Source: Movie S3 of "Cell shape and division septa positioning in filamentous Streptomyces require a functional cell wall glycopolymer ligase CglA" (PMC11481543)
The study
The authors study CglA, a membrane protein with an LCP domain and a LytR_C domain, in the filamentous, spore-forming bacterium Streptomyces venezuelae. They delete or truncate its gene and examine growth on salt, development, cell shape and the cell wall.

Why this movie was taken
To follow the position of CglA in living cells. Wild-type S. venezuelae carries an integrated plasmid expressing CglA with the yellow fluorescent protein YPet at its amino-terminal end, from the constitutive ermE* promoter. Yellow is the YPet-CglA signal, laid over a grey transmitted-light image. Spores were loaded into a microfluidic plate (B04A, CellASIC) and perfused with MYM medium for 4 h, then with spent MYM, at 30°C. Single panel, 100× magnification, one image every 15 min; the printed clock runs from 01:30 h to 21:45 h. Scale bar 10 µm. The paper does not describe the regularly spaced blocks and the large square outline in the field.

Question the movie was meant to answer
Where is YPet-CglA in the cells, and does its position change over time?

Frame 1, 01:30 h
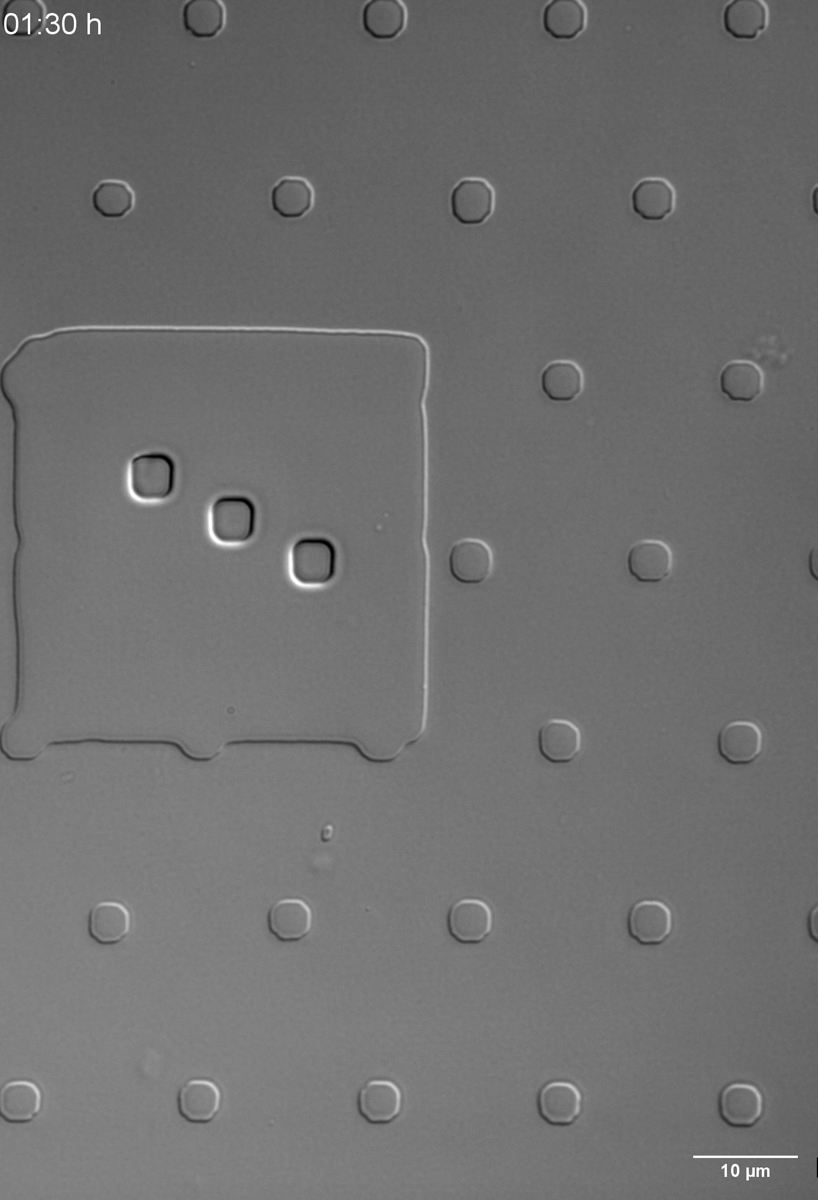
Streptomyces venezuelae grows as a filament: a spore germinates, pushes out a germ tube and extends by inserting new wall at its hyphal tips, where the polarity protein DivIVA recruits the wall-building machinery. Branches arise from new tips on the side walls, and when nutrients run down, hyphae differentiate and divide into chains of spores. In other Gram-positive bacteria, LCP-domain proteins attach glycopolymers to peptidoglycan at the outer face of the membrane, so CglA could plausibly act where new wall is made, at tips or septa, or all along the membrane. Following YPet-CglA through growth should separate these options. Because the ermE* promoter is constitutive and the wild-type gene is still present, the signal reports where the protein goes, not when the native gene is switched on.

At 01:30 h, in rich MYM, the system is still at the spore stage. One compact body just over 1 µm long, below the large square outline, is probably the founding spore; it has no clear germ tube, although its slightly two-part shape could be early swelling or two joined spores. It shows no discernible YPet-CglA, so the fusion is either scarce or below detection here. The regular blocks are probably supports of the flow chamber.

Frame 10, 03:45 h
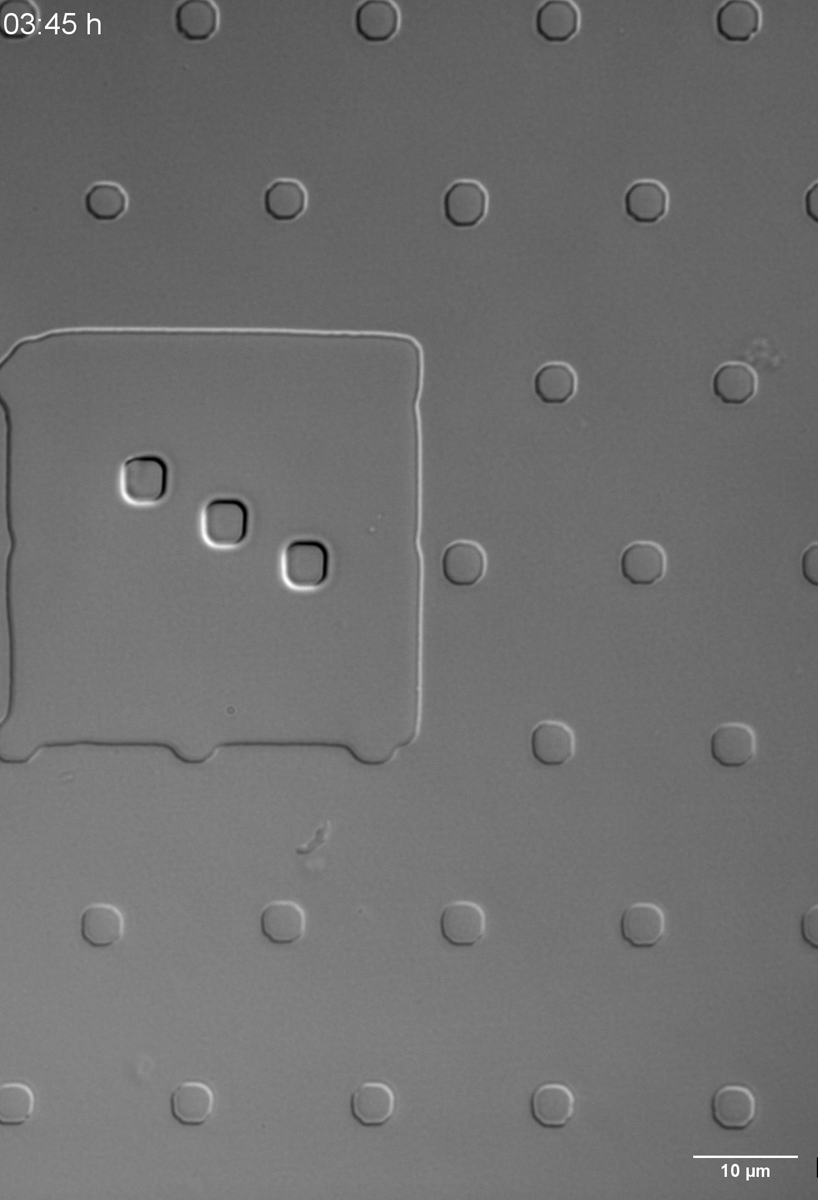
The spore has germinated: it has left dormancy and switched from swelling to polarised growth, which confirms the compact body as the founder. It starts to lengthen by about 02:15-02:30 h and by 03:45 h is a bent, uneven filament roughly 4 µm long, about three times its starting length, so net extension is about 2 µm per hour. Outgrowth seems to lie on both sides of the original spore position, with the longer, curved part pointing away from the large square. That suggests two germ tubes, although two adjoining spores each sending out one would look similar. In Streptomyces, DivIVA marks the emergence site and directs wall synthesis there, so these ends are probably the first growing tips.

YPet-CglA is still not discernible, even at the presumed tips. Wall growth is therefore under way without a visible accumulation of the fusion, but a thin, dilute membrane signal could lie below detection, so its location remains open.

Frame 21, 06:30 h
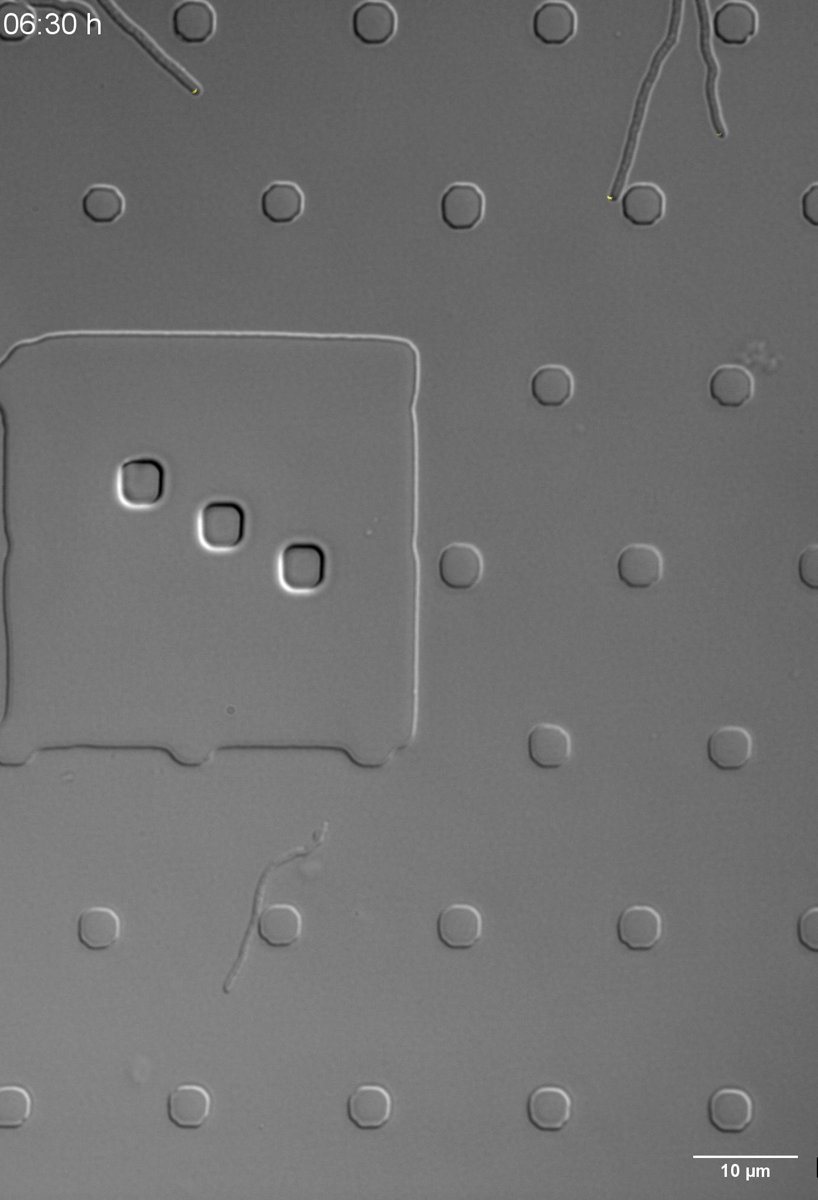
YPet-CglA first becomes visible in this interval, as small foci at the extreme tips of hyphae that have grown in from outside the field. One tip carries it faintly at 06:00 h, a second on the other side by 06:15 h, and a third has a weak focus at 06:30 h. Their lateral walls show no clear signal, which favours concentration where new wall is inserted over uniform spread in the membrane. A weak membrane pool may still be undetected. The germling's tip shows no focus.

Between 06:00 and 06:30 h, one incoming tip advances about 16 µm and its neighbour about 11 µm, although pushing or flow could contribute. The slimmer germling reaches roughly 19 µm and accelerates from about 4 to 8-9 µm per hour, probably as its biosynthetic capacity rises. Nearly all of this comes from the end pointing away from the square, while the short outgrowth on the square-facing side has paused, so the two presumed growing tips are unequal.

YPet-CglA may be recruited by the DivIVA-organised tip machinery, but co-localisation is not tested here.

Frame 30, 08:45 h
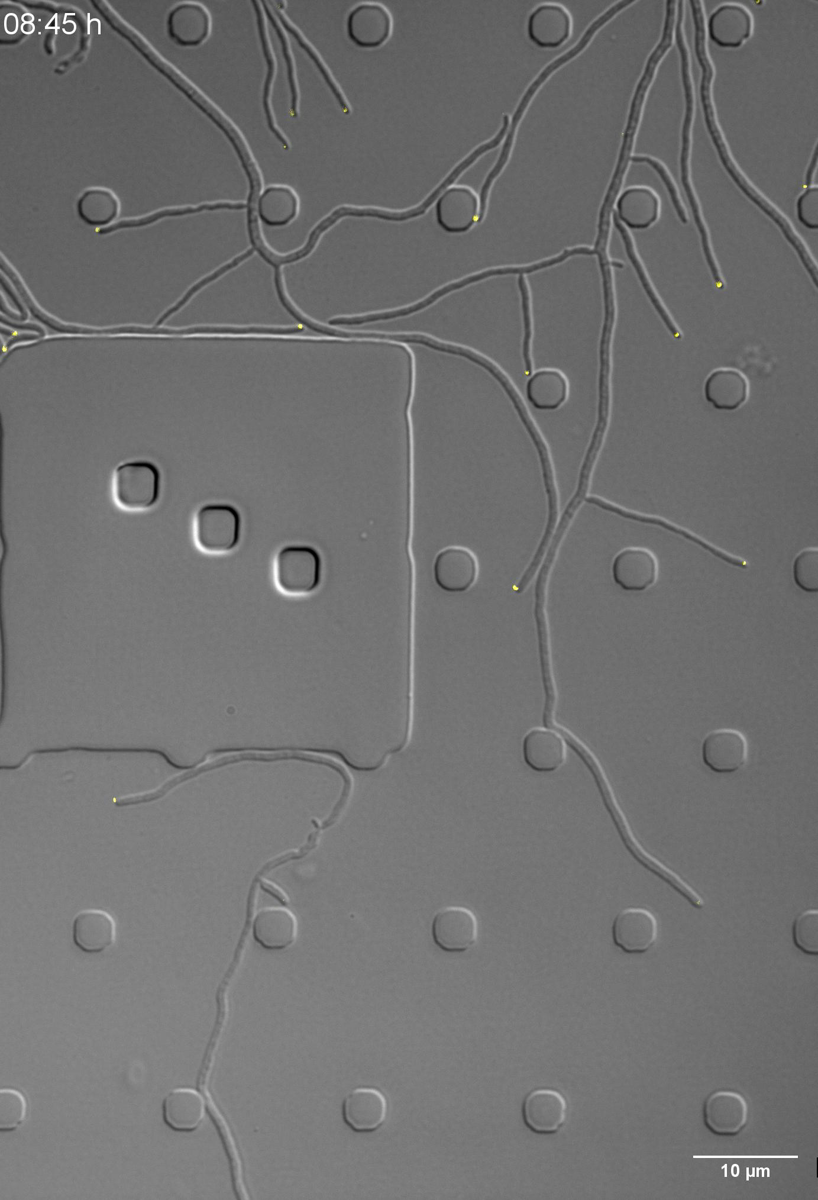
The colony is now in rapid branching growth, and YPet-CglA marks many advancing tips. The longest hypha gains about 70 µm (roughly 30 µm per hour) while its older branch points stay put, so new wall is added apically rather than by pushing from behind. The other incoming leader forks close to its tip by 07:15 h, with a focus on each daughter. This would fit splitting of a DivIVA polarisome, which is not visible here.

Side branches often emerge without a focus and gain one as they lengthen, suggesting gradual recruitment. Conversely, a branch approaching another hypha slows after 08:00 h and stops beside it, and its focus is gone by 08:15 h, hinting that retention depends on active growth. The leading tip, however, still advances with little detectable focus at 08:45 h, perhaps because of focal plane, so the link is not strict.

The germling's paused square-facing outgrowth resumes at about 06:45 h, widening beyond a narrow neck next to the spore, and carries a focus by 08:30 h. This supports a second germ tube. The first one branches from its side by 08:30 h.

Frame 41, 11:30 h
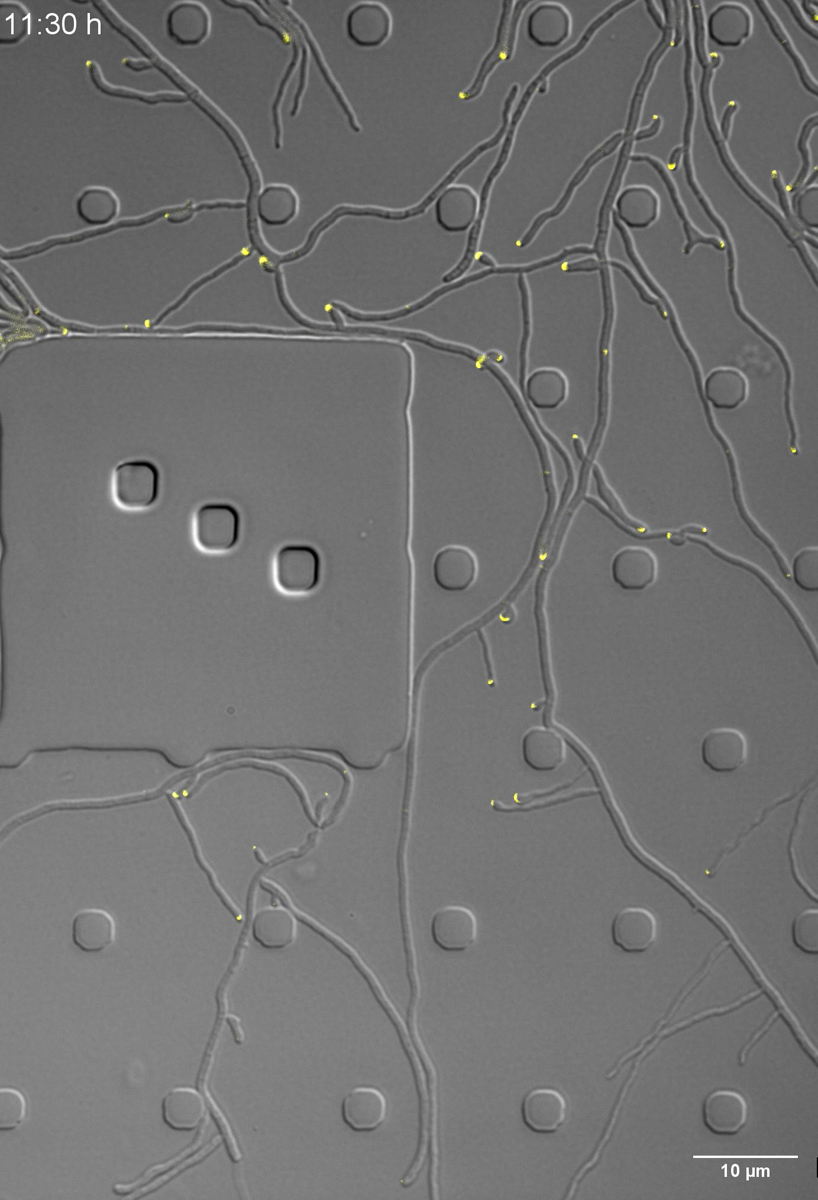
The mycelium is shifting from outward exploration to filling in, with many short new branches tipped by strong YPet-CglA foci. A faint band at the side of the central trunk at 10:00 h is a bright focus by 10:30 h, then rides the tip of a branch growing about 3 µm per hour, so CglA can be present before a branch emerges. Another tip broadens against a neighbour, and its wide signal becomes two foci before it forks.

From about 09:15 h, YPet-CglA also forms thin bands across the full width of older hyphae. Several stay fixed for two hours, as expected of vegetative cross-walls. A diffuse signal appears along the lateral walls of crowded hyphae at the square's upper edge and of the branch that had stalled there, fading after 11:00 h. This is probably a wider membrane pool, so the protein is not confined to tips.

Between 09:15 and 09:30 h the far part of the germ tube collapses to a faint ghost with a sharp boundary; the near part stays intact and branches. A cross-wall probably contained a local lysis, as in other S. venezuelae hyphae [PMC5680176].

Some interior tips nearly stop by 11:00 h, one keeping its focus, while a leader beside the square runs near 30 µm per hour until leaving the field after 10:45 h.

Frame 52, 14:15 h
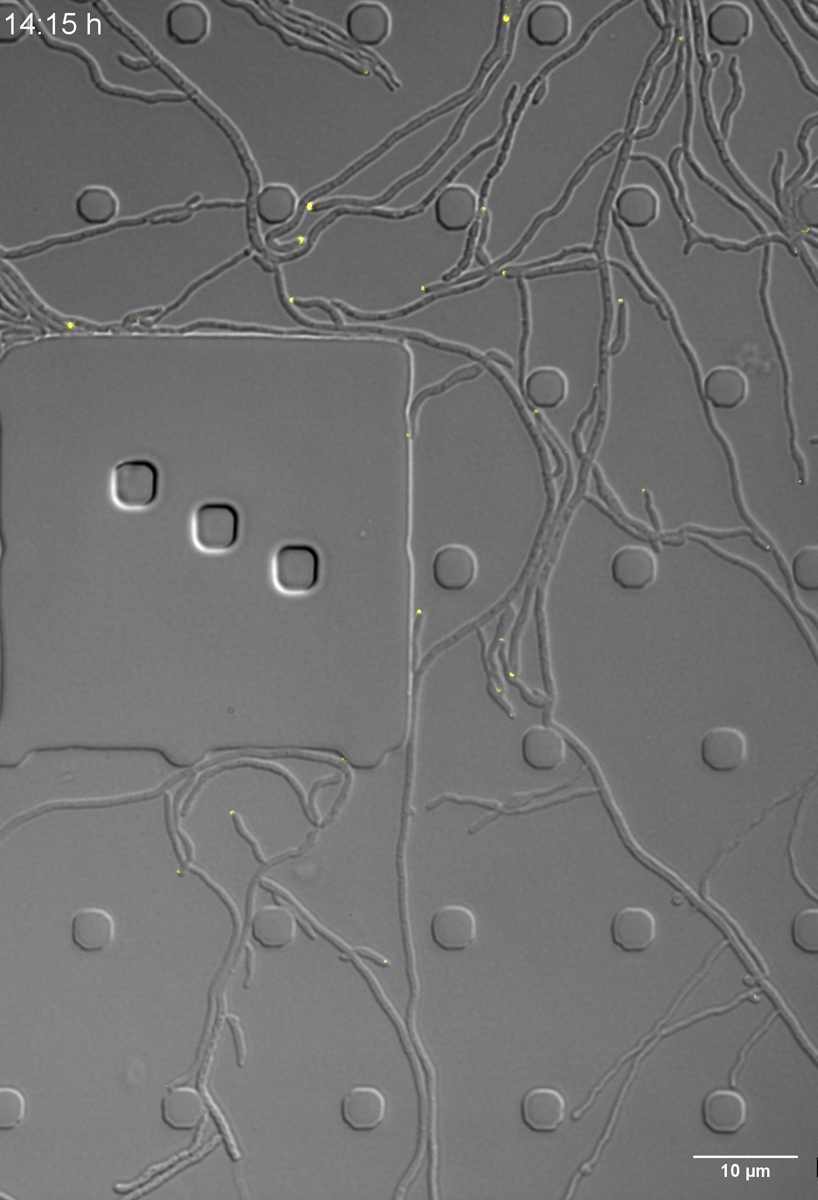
The mycelium is moving from vigorous branching to slower apical growth, and YPet-CglA withdraws from many tips as it does, with about half as many visible spots as at 11:30 h. Most interior branches now extend at about 1-4 µm per hour; one on the right has slowed to about 1 µm per hour but keeps a small focus. Two hyphae growing in from the top edge still advance at roughly 9-12 µm per hour and carry the brightest foci. The match between growth and signal stays loose: a branch low in the field lengthens after its focus has gone.

Fewer active polarity complexes or less fusion synthesis in spent medium could explain the dimming; bleaching may contribute.

One trunk site links cross-walls to branching. A band that crossed the trunk at 09:45-10:15 h has become a single edge focus by 11:30 h; it brightens, and a branch bulges there by 12:00 h. A wall-like line remains across the trunk beside it. Another spot stays put for about an hour without branching, then vanishes.

The paired hyphae near the lower edge are becoming regularly divided by 14:15 h, probably the start of sporulation septation, with no YPet-CglA visible in them.

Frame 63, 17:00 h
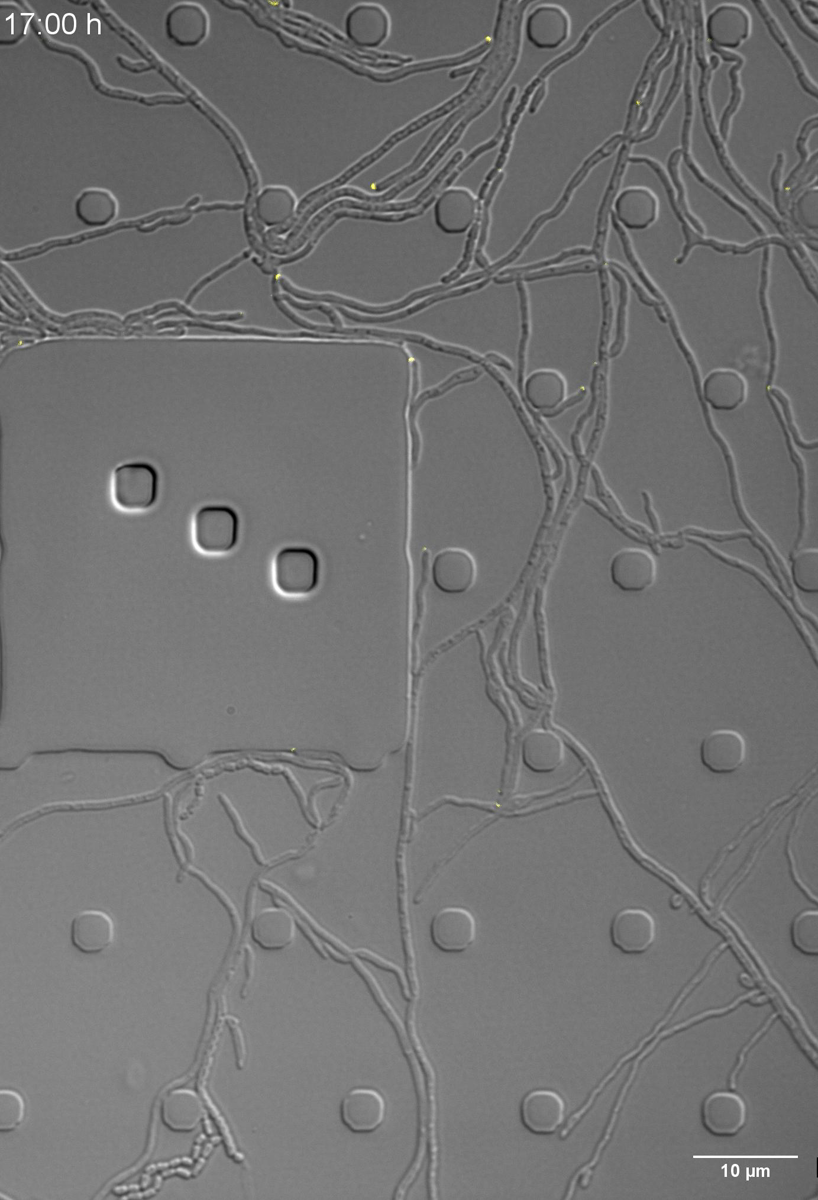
Part of the mycelium has switched from growth to sporulation, with hyphae dividing into chains of roughly 1 µm compartments. The paired hyphae near the lower edge, clearly segmented by 14:45 h, constrict and kink into chains of rounded bodies by 16:00 h. A hypha beneath the square follows, becoming a chain by about 16:15 h. In the upper bundle, a hypha still smooth at 16:00 h is evenly beaded by 16:45-17:00 h, so septation is already spreading. In Streptomyces, ladders of FtsZ rings drive this synchronous septation, usually as nutrients fail. Regular rounding argues against lysis.

These chains show no discernible YPet-CglA, neither while dividing nor afterwards, so strong enrichment at sporulation septa is not supported, although reduced fusion synthesis could hide it.

Neighbouring hyphae still extend, and YPet-CglA rides their tips: one from the top advances about 21 µm (7-8 µm per hour), another above the square about 5 µm per hour. Two tips jammed beside a pillar lose their foci by 16:00 h. Two foci move slowly up the square's side at 2-3 µm per hour, the upper one visible from about 15:15 h. Tip association therefore persists at many growing ends, but some tips still lengthen without visible signal.

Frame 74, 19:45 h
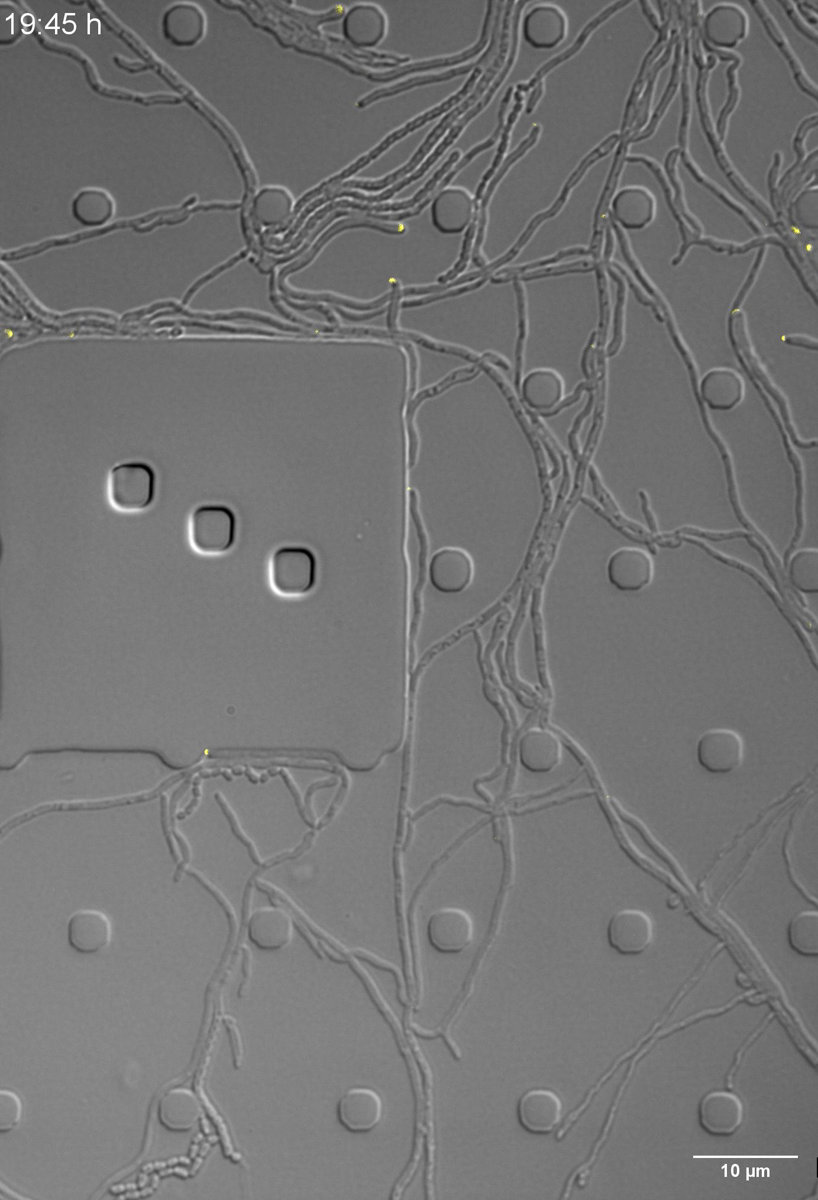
The mycelium is now divided between spore chains that have stopped growing and vegetative tips still building wall, and YPet-CglA stays with the second group. A hypha below the upper pillar turns along the bundle and advances about 14 µm, speeding up from roughly 3-4 to 8 µm per hour as its focus brightens. Other focus-bearing tips move more steadily at 2-3 µm per hour: one along the square's lower edge, one up its side and one past its upper corner. Renewed brightness in some tips argues against bleaching as the main cause of the earlier dimming; renewed synthesis or recruitment is possible.

Speed and brightness can still part company. A hypha in the lower centre runs at about 10 µm per hour from 17:30 to 19:15 h while its tip focus dims roughly sevenfold without vanishing. The focus is gone by 19:30 h, as the hypha nears the trunk and forks. A large cluster is therefore not needed for fast extension, although focal depth could contribute, and native CglA is unlabelled.

Sporulation has spread: several hyphae of the upper bundle are regularly beaded by 18:30 h and stay so, with no YPet-CglA in the beads. The older chains persist, also without discernible signal.

